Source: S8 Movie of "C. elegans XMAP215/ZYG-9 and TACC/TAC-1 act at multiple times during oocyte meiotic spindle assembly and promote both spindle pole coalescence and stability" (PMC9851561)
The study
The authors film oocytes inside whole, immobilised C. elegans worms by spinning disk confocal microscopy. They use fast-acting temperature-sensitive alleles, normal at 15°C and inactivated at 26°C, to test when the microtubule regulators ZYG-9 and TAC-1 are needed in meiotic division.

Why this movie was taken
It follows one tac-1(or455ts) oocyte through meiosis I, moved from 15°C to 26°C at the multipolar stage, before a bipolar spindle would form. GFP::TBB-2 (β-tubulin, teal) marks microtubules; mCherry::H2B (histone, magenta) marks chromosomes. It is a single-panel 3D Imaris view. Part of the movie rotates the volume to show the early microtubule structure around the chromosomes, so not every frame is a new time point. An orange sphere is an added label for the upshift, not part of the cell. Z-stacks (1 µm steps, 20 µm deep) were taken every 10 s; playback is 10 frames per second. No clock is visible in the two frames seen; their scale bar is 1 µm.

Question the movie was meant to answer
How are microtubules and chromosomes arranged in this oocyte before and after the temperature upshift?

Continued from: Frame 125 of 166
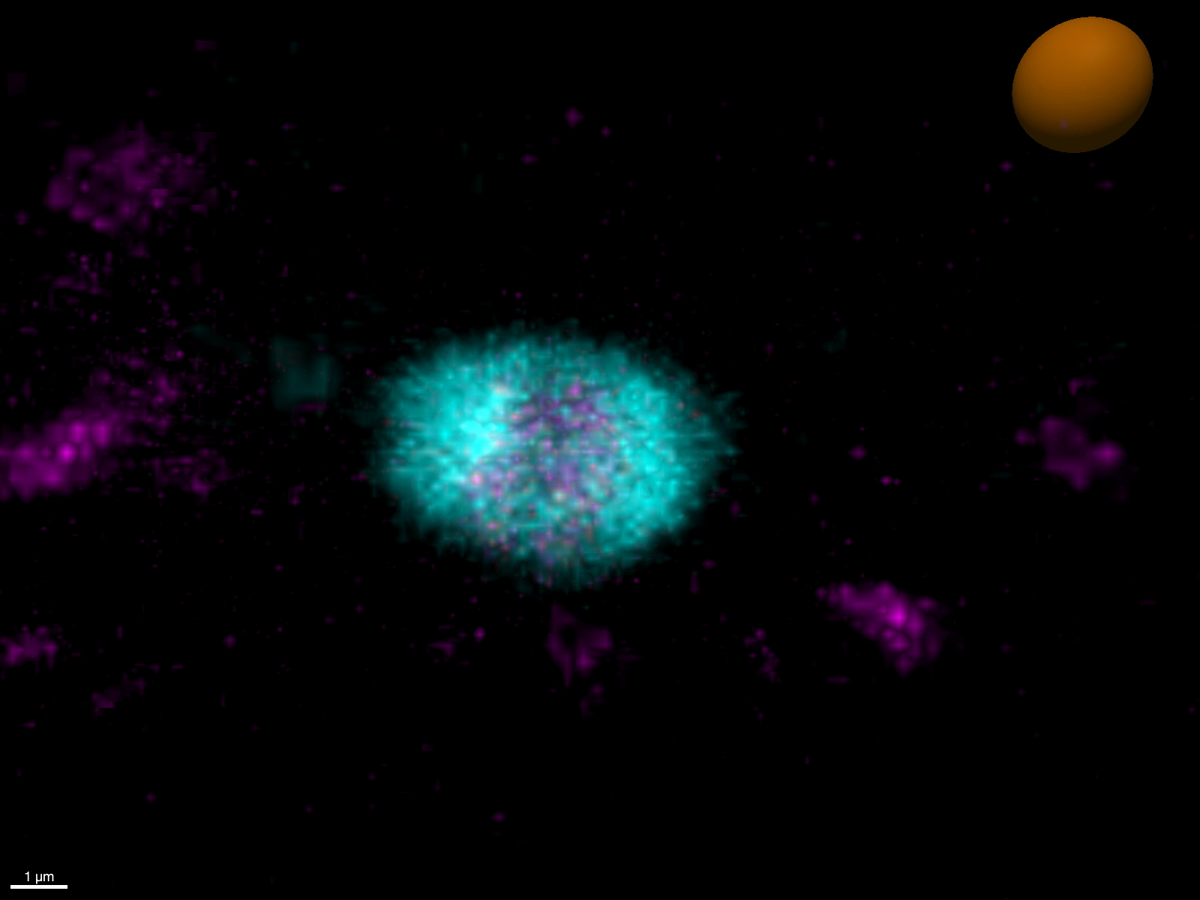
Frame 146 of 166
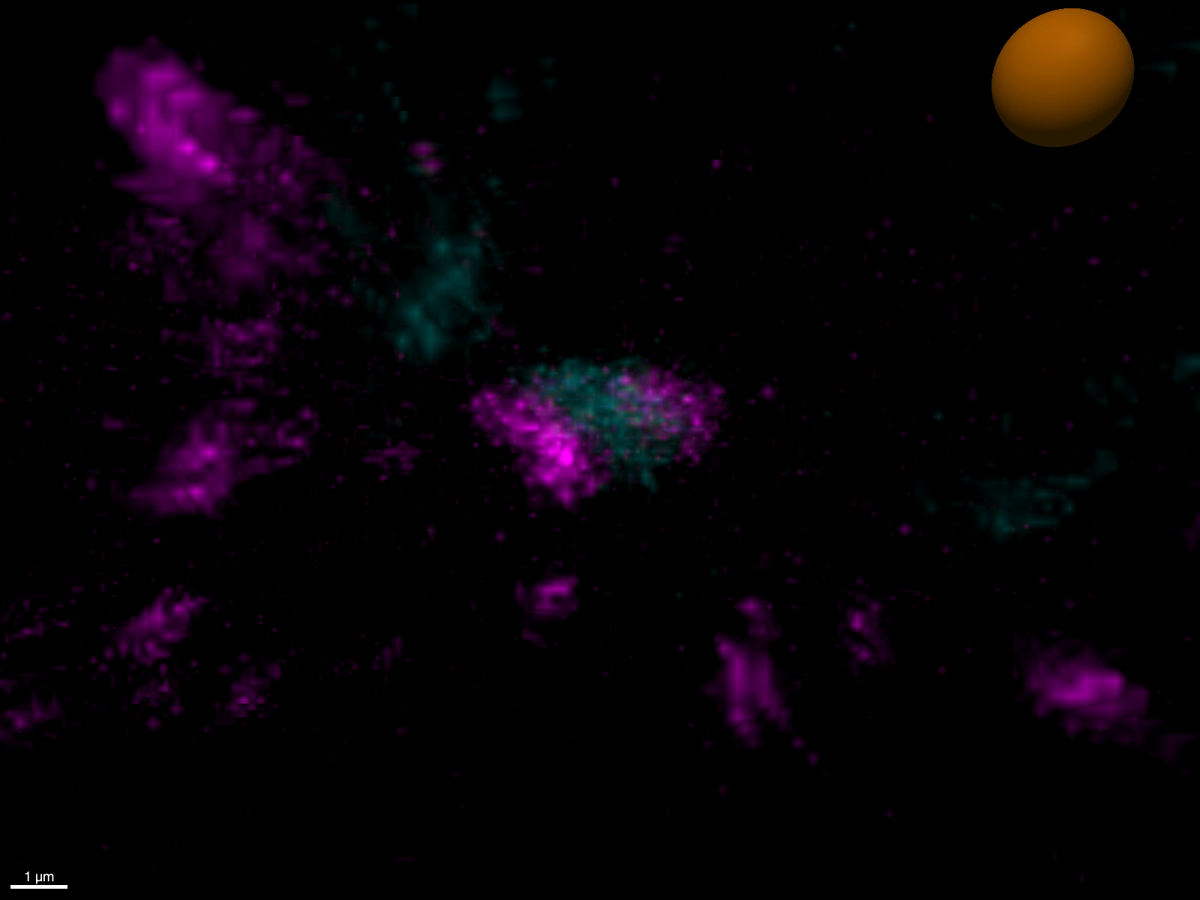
The oocyte enters anaphase I and divides its chromosomes into two sets, about 12 min after the upshift at 10 s per frame. The spindle shortens from about 6 to 4.5 µm and rounds up, and its central mCherry::H2B band splits into two groups, whose separation grows from roughly 1.4 to 2.3 µm. Separase has probably cleaved the cohesin holding homologues together.

GFP::TBB-2 fades outside the chromosomes but persists between them. This fits the usual *C. elegans* oocyte anaphase, in which poles disassemble and microtubules between the sets push them apart [PMC5684144]. Dimming or tilt may exaggerate the loss, but faint tubulin elsewhere does not fade in step.

The shortening and blunt ends I tentatively linked to poor pole integrity now fit normal preparation for anaphase better. The two sets start with nearly equal histone signal, and one looks about half as bright only in the last 30 s or so, which suggests depth or tilt more than unequal segregation. Two-way segregation does not show that TAC-1 is dispensable: another tac-1(or455ts) oocyte upshifted at the multipolar stage in this study showed no clear separation into two sets. Oocytes of other mutants can also segregate chromosomes after their spindles lose order, by rebundling microtubules in anaphase [PMC5614648]. No polar body is visible.

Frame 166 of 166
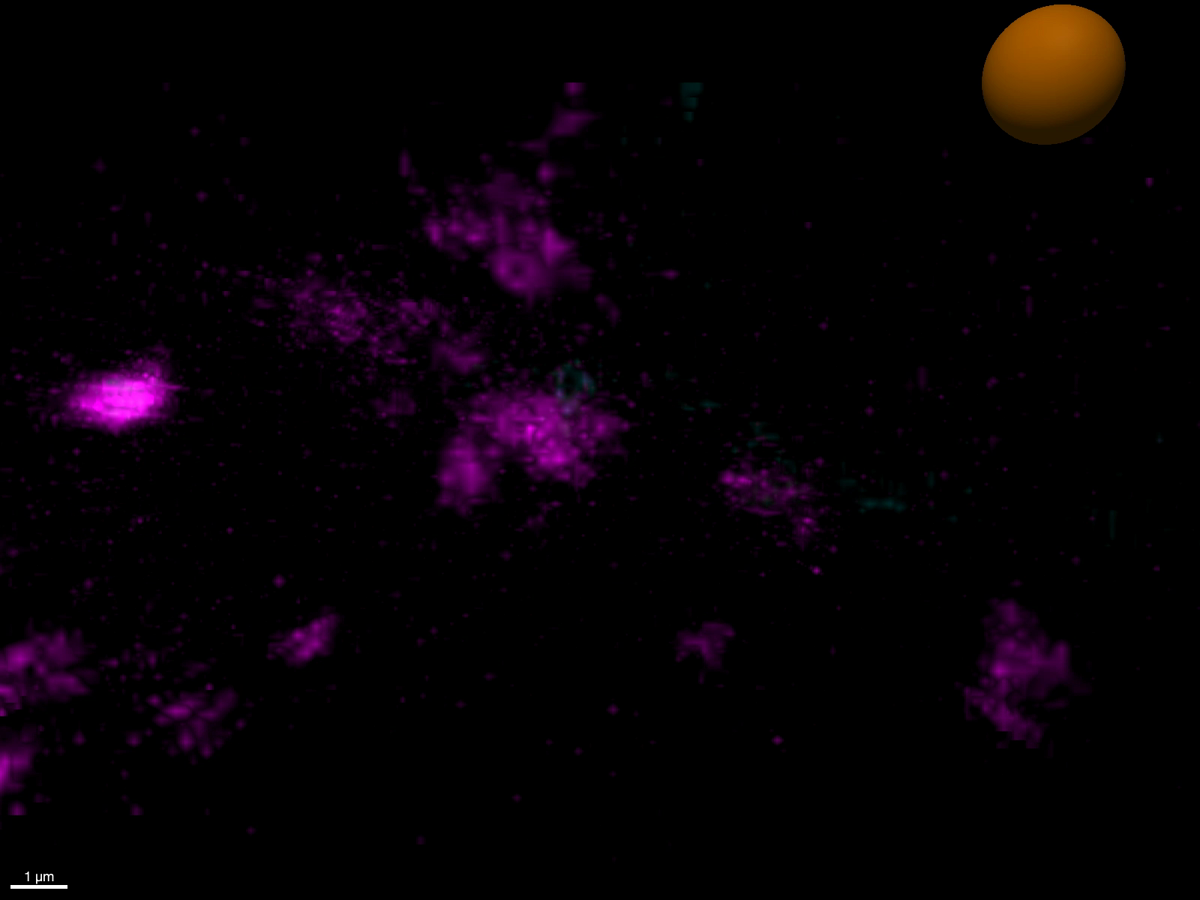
The oocyte carries anaphase I further, driving its two chromosome sets apart without merging them again, which confirms the division is two-way. The mCherry::H2B sets move from about 2.3 to 4.5 µm apart over roughly 3 min, then stop separating, probably because of tilt or the end of separation. GFP::TBB-2 first bridges the widening gap, as expected if microtubules lengthening between the sets push them outward. It then thins to a remnant beside the larger set, which fits central spindle disassembly, although tubulin elsewhere also fades, so bleaching or depth may contribute.

The sets look unequal, one smaller and dimmer. Because they began anaphase with similar histone signal, depth or tilt probably explains much of this, though missegregation is not excluded. The smaller set could be the one destined for the first polar body; no extrusion is visible. The mass touching the larger set at the end drifts in from outside, so it is probably a sperm nucleus rather than a lagging chromosome.

About 15 min after upshift, this oocyte has divided its chromosomes in two despite its long multipolar phase. That fits a delay in joining the poles that was overcome in time, perhaps because TAC-1 was incompletely inactivated. It does not show that TAC-1 is unnecessary after the multipolar stage.

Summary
A C. elegans oocyte builds its spindle without centrosomes: microtubules surround the bivalents, gather into several foci, then normally coalesce into two poles. Frames 1–48 rotate one early moment, showing six scattered bivalents in an uneven GFP::TBB-2 cage about 9 µm across, with bundles crossing its interior. From frame 49, apparently real time at 10 s per frame, the cage filled in and formed several foci by frame 58. The upshift label appeared at frame 72, while the array was multipolar.

The foci kept remodelling for about 6.5 min. The array looked two-ended near 3.5 min (frame 94), then multipolar again (frame 104). Between frames 109 and 113 it became two-ended and the bivalents gathered quickly. By about 9 min (frame 125), chromosomes filled a central band and the spindle was already shortening. Two chromosome sets were separating by about 10–12 min (frames 133–146). They reached about 4.5 µm apart, and tubulin had almost gone by about 15 min (frame 166). Motors and crosslinkers probably drove the gathering; neither was imaged.

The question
Before the upshift, microtubules formed a cage with interior bundles around six separate bivalents (frames 1–54), then a multipolar array with bivalents still scattered (frames 58–70). Afterwards, the array stayed multipolar for about 6.5 min (frames 72–111), became roughly two-ended with chromosomes centred (frames 112–125), and divided them into two sets (frames 128–166).

The movie answers the arrangement question clearly before the upshift and partly after it, because tilt and depth could hide extra poles and late bivalents do not resolve. A control oocyte upshifted at the multipolar stage (S3 Movie) had two ends within 1–3 min and held them for several minutes before shortening, so here pole coalescence was late and the two-ended phase short. That fits a need for TAC-1 in joining the poles, as knockdown work found [PMC7328010]. Segregation into two sets does not make TAC-1 dispensable: another oocyte of the same allele and upshift (S6 Movie) showed no clear separation. One oocyte, without a measure of inactivation, cannot settle it.

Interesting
1. The array looked two-ended at frame 94 but multipolar at frame 104, before chromosomes centred. Reduced TAC-1 may let partly joined poles come apart, as rapid removal of ZYG-9 does to finished poles [PMC9757581]. Confidence is low, because tilt could hide a pole. Tracking a tagged pole protein such as ASPM-1 in 3D, in control and upshifted oocytes, would test this.

2. Microtubule bundles cross the early cage interior and pass beside bivalents (frames 1–54), before the upshift. TAC-1 or ZYG-9 knockdown gives the same arrangement [PMC7328010], so the mutant protein may be partly weak at 15°C. I am fairly confident of the bundles but not of the cause, since a control cage (S7 Movie) has an occasional inner strand. Counting interior bundles in control and mutant oocytes kept at 15°C would test this.

3. The oocyte entered anaphase about 10 min after the upshift, close to the control's 11 min, although its poles joined minutes later. Anaphase timing may not wait for a bipolar spindle here. Confidence is moderate, from one oocyte of each kind. Timing nuclear envelope breakdown, bipolarity and anaphase in many oocytes would show whether late coalescence predicts unequal or failed segregation.

